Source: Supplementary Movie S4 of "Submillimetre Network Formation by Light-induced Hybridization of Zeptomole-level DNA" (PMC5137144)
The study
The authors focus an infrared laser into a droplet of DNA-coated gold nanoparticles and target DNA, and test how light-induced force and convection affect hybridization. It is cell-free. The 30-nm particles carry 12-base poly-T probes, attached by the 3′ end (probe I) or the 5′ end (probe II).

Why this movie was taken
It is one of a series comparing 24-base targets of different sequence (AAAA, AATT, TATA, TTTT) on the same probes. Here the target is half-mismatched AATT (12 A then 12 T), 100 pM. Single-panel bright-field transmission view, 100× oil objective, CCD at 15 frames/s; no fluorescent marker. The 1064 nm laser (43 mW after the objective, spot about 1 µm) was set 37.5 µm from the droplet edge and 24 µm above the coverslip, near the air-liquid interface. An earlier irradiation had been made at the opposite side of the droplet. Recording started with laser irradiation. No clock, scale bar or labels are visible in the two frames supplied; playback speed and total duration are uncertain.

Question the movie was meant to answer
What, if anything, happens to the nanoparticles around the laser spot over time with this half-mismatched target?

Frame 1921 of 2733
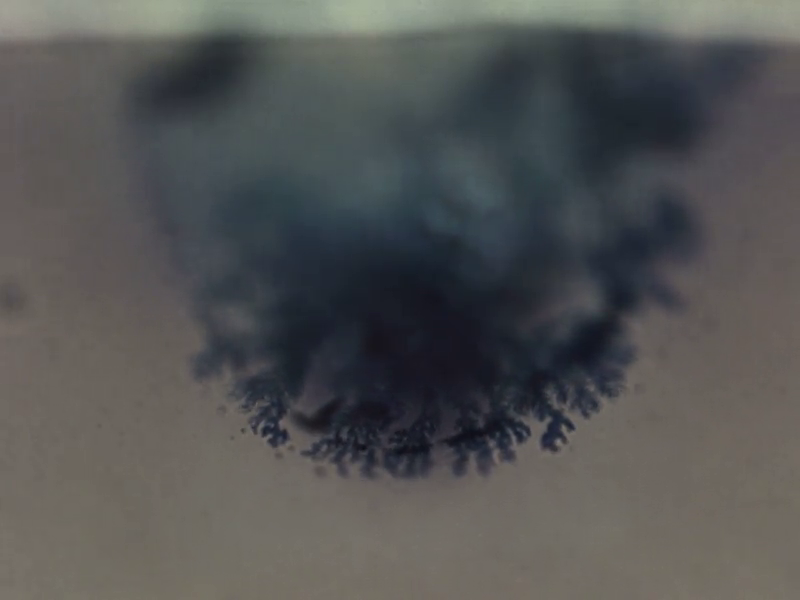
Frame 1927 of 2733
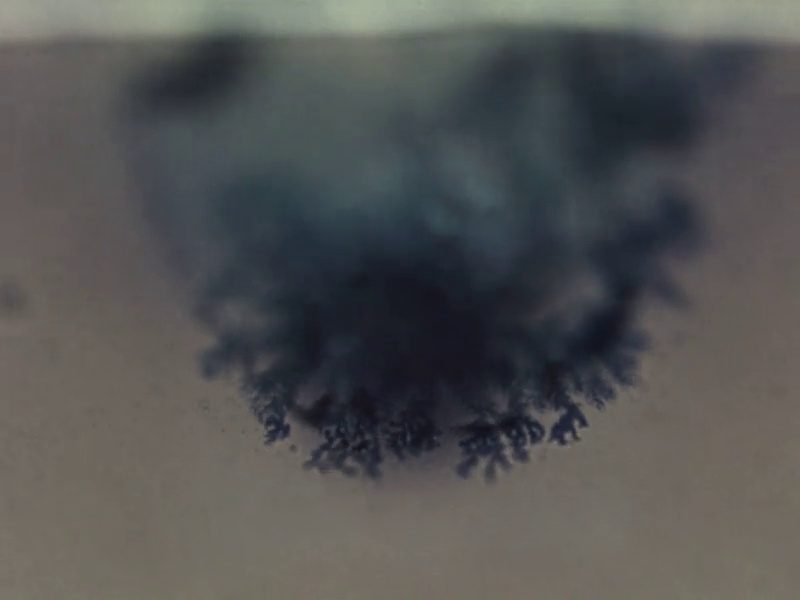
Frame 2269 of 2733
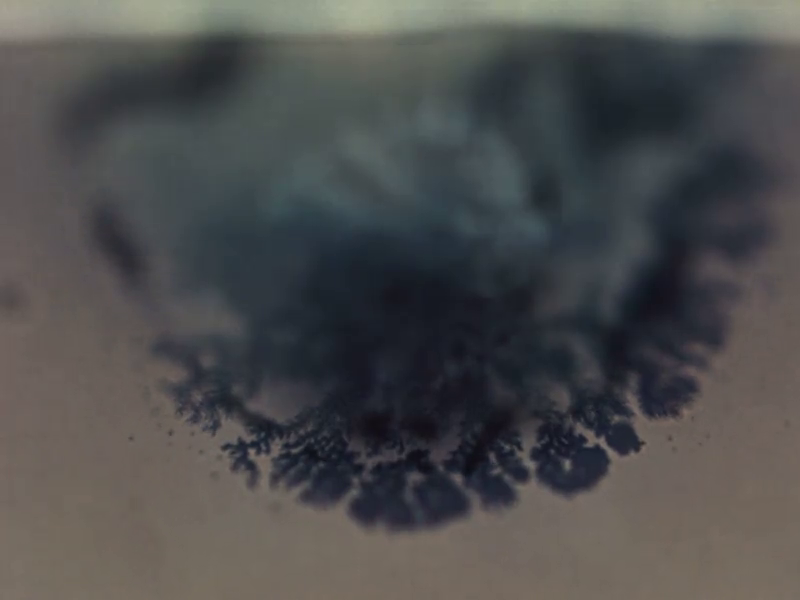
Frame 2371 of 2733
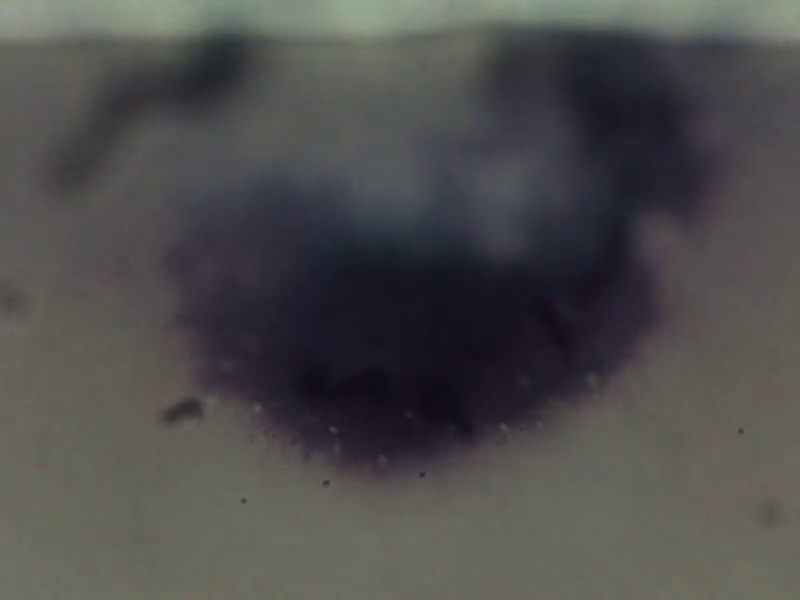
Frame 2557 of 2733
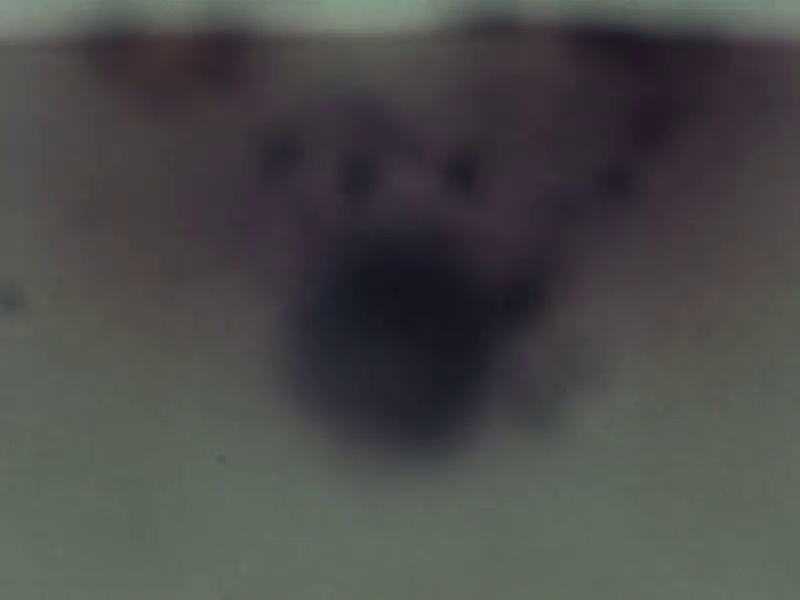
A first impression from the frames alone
The network seems to swell shut after the break: clefts close while particle coupling weakens. Seen: at 2269 deep, sharp clefts separate the lobes. By 2341, after the abrupt break, the same margin is an almost continuous sheet with a few sharp pinholes, and its tint is closer to dispersed gold. Fragmentation should open gaps, but here the gaps close while the optical sign of close packing falls. Established: plasmon coupling weakens as the distance between gold particles grows. Inference: the network is a soft film held compressed while the laser drive is on. It dilates as one sheet when released, before it later turns to haze. Flattening of tilted lobes, overlap of layers or a focus change could also hide the clefts.

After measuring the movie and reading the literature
Gold network closes its gaps without general swelling
After about 153 seconds, probably when the laser was switched off, gaps closed and the colour shifted toward that of separated gold in 3 of 3 networks of this kind, but tracked points moved sideways together in 2 of them and in none spread enough to show swelling as the cause.

Not testable here: the shutter was not logged and there is no focus stack or spectrum after 150 s. Each DNA sequence is one movie.

What is seen. The first reader was right that clefts close while the tint moves toward dispersed gold. In S4 the picture breaks between frames 2301 and 2306, and S3 and S5 break at 2306-2311 and 2301-2306. At 15 frames/s this is 153-154 s; Methods give 2.5 min on, then 0.5 min off. Laser-off is thus a strong inference. After it, clefts shrink in 3 of 3 lobed networks: in S4 from 5871 to 375 px. The red/green optical-density ratio falls in 3 of 3, and still falls with a fixed background (S4 1.156 to 0.983). S6 formed no comparable sheet. Blur contributes, earliest in S5, but S4 loses 84% of cleft area by 2346 with nearly unchanged median edge gradient.

Is it swelling? Not in S4. Between 2306 and 2331 distances around the laser spot shrink to 0.86 (0.83-0.89), while outward distances stay at 0.99. From 2331 to 2361 seven pinholes keep their spacing (0.995) while clefts fall from 2076 to 375 px. This meets the reader's own refutation test, with the caution that some pinholes may be beads or bubbles.

The other movies limit the alternative too. S5 contracts around the spot (0.93, 0.90-0.97). S3 does not (1.02, 0.97-1.06), and even extends slightly: 1.035 in area at the break and 1.03 outward afterwards. So sideways contraction occurs in 2 of 3 and is not required for closure. In all three, patch strain shows no clear link with colour change.

Best account, about 50%. When the drive ends, neighbouring lobes are pushed together in S4 and S5, and remaining gaps fill with loosened gold or are covered; blur finishes the picture. The contraction is measured in projection; the infill and its cause are inferred. Rising green density at tracked points in S4 and S5 fits infill or overlap, but S3 does not show it. Layer flattening or overlap is the strongest rival (25%): the margin jumps 24 px within 0.33 s, and a veil lies behind the S3 rip.

Context. The paper's images of this experiment stop at 150 s, and no account of the aftermath was found in its text or supplement. Release of heat-driven assemblies at laser-off is already known (PMC8901786). What remains is a modest new case: a network attributed to DNA hybridization loosens optically within seconds of the apparent laser-off, even with complementary target, without a common swelling.

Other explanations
1. Swelling of a film formerly held compressed (first reader), about 5% for S4 and about 10% as a general account. For: S3 dilates slightly at the step (area 1.035, 1.01-1.06) and radially afterwards (1.03, 1.003-1.06); S4's outline grows from 81k to 90k px in the step and S3's from 83k to 98k. Against: S4 and S5 contract, and S4 pinhole spacing is constant, which meets the reader's refutation test. S3 extension is a few per cent and its hoop interval includes no change.
2. Flattening, tilt or overlap of layers, about 25%. For: a 24 px margin jump within 0.33 s in S4 and S3, clumps suddenly sharp at 2306, a grey veil behind the rip in S3. It could also mimic S4 contraction. Against: does not by itself give the progressive tint change. Not testable without a focus stack.
3. Defocus alone, about 10%. For: texture and edges degrade in all three, early in S5. Against: in S4, 84% of cleft area is lost by 2346 with median edge gradient 0.045 to 0.040; in S5, 73% is lost by 2311 with 0.041 to 0.037.
4. Infill alone, about 10%; best fit to S3, but does not give the S4 hoop contraction.

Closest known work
Nearest opened: PMC8901786 (passages read): silica beads gathered by laser heating of graphene oxide disperse as a swarm when the laser is switched off, repeatedly. Same: assembly held by the optical drive and released at laser-off. Different: no DNA, gold colour, network or strain measurement. Left as new: cleft closure with a redder tint in a DNA-gold network, and a strain measurement showing no common swelling.
PMC9464242 (passages): 1064 nm laser gathers gold particles at a glass/solution interface; no laser-off result in the passages read.
PMC7589520 (passages): laser-heated gold and convection; no network release in the passages read.
PMC8478152 (abstract only): shutter limits laser-driven convection.
PMC11799874 (abstract only): unjamming and relaxation of compressed particle rafts.

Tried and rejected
Dense optical flow gave no output, apparently a timeout; replaced by forward-backward patch tracking. A first pinhole set with badly tracked points (correlation 0.39 and 0.63) gave a false contraction to 0.6-0.7; seven points with correlation of at least 0.84 were kept. Raw sheet area (90k to 53k px) is not used as strain because the sheet leaves the window. Recoil as a common mechanism was tested by splitting strain into hoop and radial parts and dropped: it holds in 2 of 3. Background shift as the source of the colour change was tested with a fixed background: the fall is smaller but remains. No stored frame pair was identical.

